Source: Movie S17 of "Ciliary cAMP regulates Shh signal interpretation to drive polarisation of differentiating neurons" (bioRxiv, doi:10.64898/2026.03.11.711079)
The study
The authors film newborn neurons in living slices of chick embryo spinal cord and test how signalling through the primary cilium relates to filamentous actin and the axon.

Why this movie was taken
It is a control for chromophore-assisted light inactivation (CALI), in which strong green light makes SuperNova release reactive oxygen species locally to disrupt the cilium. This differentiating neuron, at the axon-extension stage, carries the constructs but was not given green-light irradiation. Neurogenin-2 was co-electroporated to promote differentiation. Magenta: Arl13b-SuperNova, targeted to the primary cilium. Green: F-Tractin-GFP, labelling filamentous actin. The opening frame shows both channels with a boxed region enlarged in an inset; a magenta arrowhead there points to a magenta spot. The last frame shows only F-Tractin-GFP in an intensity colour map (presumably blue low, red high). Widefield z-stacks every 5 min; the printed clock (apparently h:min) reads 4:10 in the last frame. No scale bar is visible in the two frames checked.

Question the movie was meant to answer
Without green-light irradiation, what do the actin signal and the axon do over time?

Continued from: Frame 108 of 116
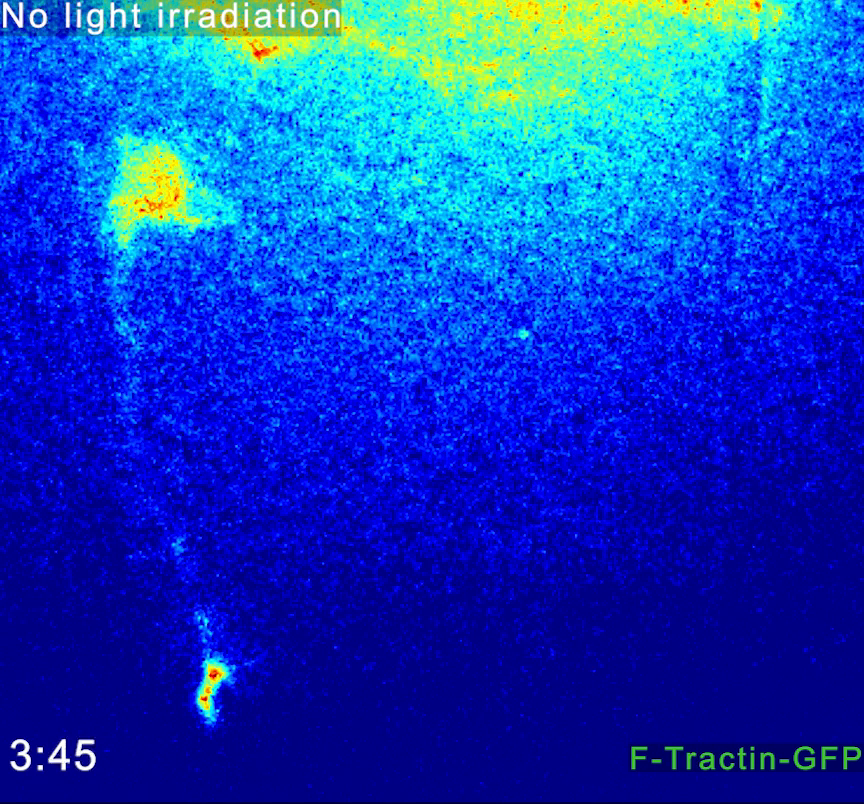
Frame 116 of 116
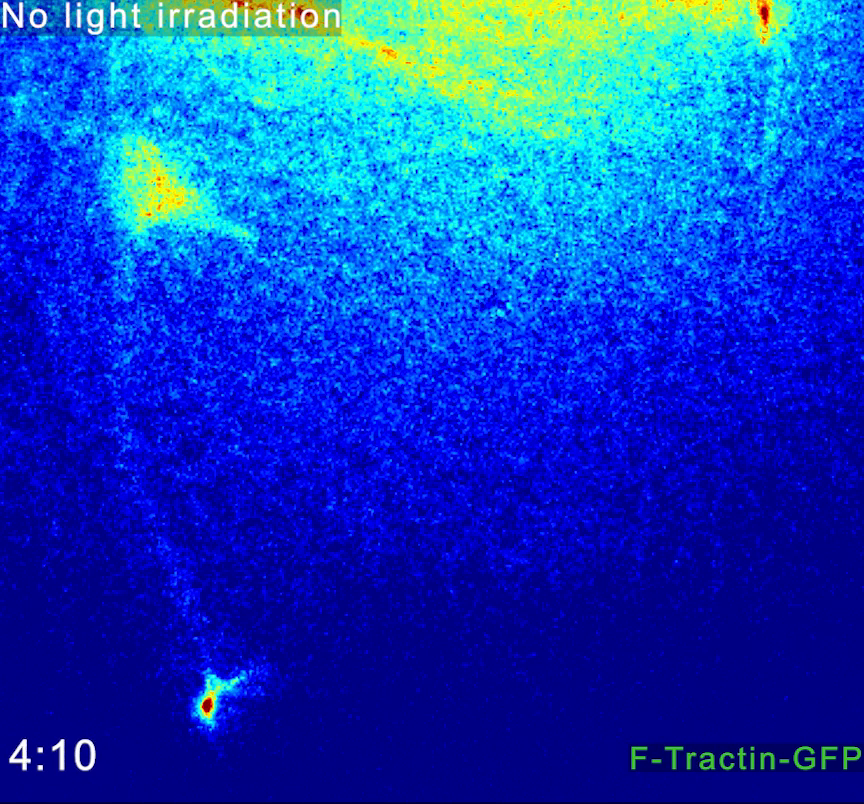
The growth cone is still testing directions, and the axon ends the movie with little further net advance. At 3:50 the cone stretches forward as a narrow column with an F-Tractin-GFP focus at its front. By 3:55 it has lost most of that forward actin, leaving only a thin process ahead, while actin fills a lobe to one side. So a protrusion that had already filled with actin was emptied again, unlike earlier, when a filled process held and the cone followed. From 4:00 to 4:10 the actin focus moves only slightly forward, and the thin process shortens and fades, probably because it gripped poorly. The cone ends compact and actin-rich, but the side projection is now stronger and could be a persistent filopodium or an early branch. No outward wave is evident, so local assembly probably explains the recovery.

The soma narrows toward the second neurite, which extends slightly, so its earlier shortening was reversible.

Without green irradiation, this neuron kept remodelling its actin and lengthened its axon in a burst between pauses, though cilium integrity was not shown.

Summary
This newborn neuron keeps its axon through repeated actin remodelling and lengthens it only when growth-cone protrusions are stabilised. At first F-Tractin-GFP marks filaments in the soma, at the axon base and in a sideways distal segment. That segment collapses between 0:10 and 0:45 while the shaft holds its length, so the neuron probably withdrew a failed branch. From 0:50 to 2:30 actin patches repeatedly appear along the shaft and the growth cone spreads and compacts, while soma and tip come slightly closer together. The compact soma and axon-base foci are gone by 1:30, but the soma brightens again at 1:40; a probable second neurite is visible by 1:50. The axon lengthens from 2:40 to about 3:20, as the cone extends protrusions and then fills them with actin. It then pauses, and the cone tests directions until 4:10. Actin assembly presumably pushes the front, while adhesion and, from other work, microtubules make the gain lasting. Neither was labelled here.

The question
Without green-light irradiation, actin stays dynamic and the axon survives and grows in a burst. Strong actin shifts from soma, axon base and cone (0:25) to mainly the cone (2:55, 4:10). Straight soma-to-tip distance falls by roughly a tenth by 1:50, then rises from 2:35 to 3:20 and ends about a quarter above its starting value. Total path gain is smaller, probably under a tenth, because the sideways segment was lost first. The movie answers this clearly for one neuron, but only partly as a CALI control: the cilium appears only in the opening still, and bleaching or focus may explain part of the soma and shaft dimming. Survival for 4:10 is also a short test. In earlier work irradiated neurons extended for about 3 h before collapsing, while 18 of 21 unirradiated ones extended normally (PMC7252506). In this paper's irradiated-cilium movie, the axon is still present at 8:35 and its actin is reduced to a stub by about 13 h.

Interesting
1. Actin patches run outward along the shaft about four times (0:30–0:55, 1:00–1:35, 1:50–2:00, 2:05–2:25), yet the axon grows only after these runs stop. In cultured hippocampal neurons, growth cones retract toward incoming waves, and elongation is lower when waves are frequent (PMC5741660). Waves here may keep the cone exploring rather than drive growth. Confidence is low to moderate, since 5-min sampling cannot exclude local assembly and the shaft dims late. Faster imaging with photoactivatable actin would test transport.

2. Thin processes lead and actin fills them later when the axon advances (3:05–3:20), but filling is not enough: a forward column holds actin at 3:50 and is emptied by 3:55. Grip may decide which succeed. I am fairly confident of the order, not the cause. Imaging an adhesion marker and microtubule plus ends, then perturbing integrins, would test it.

3. The soma loses its strong actin between about 2:25 and 2:55, just as growth starts and the cone brightens. The neuron may be shifting actin assembly toward the cone, or the two events may be unrelated. The surrounding tissue does not dim in step, which argues against a general loss of signal but not against focus. Confidence is low. Comparing F-Tractin with a volume marker in many neurons would test focus and bleaching; local actin disruption in the soma would test cause.

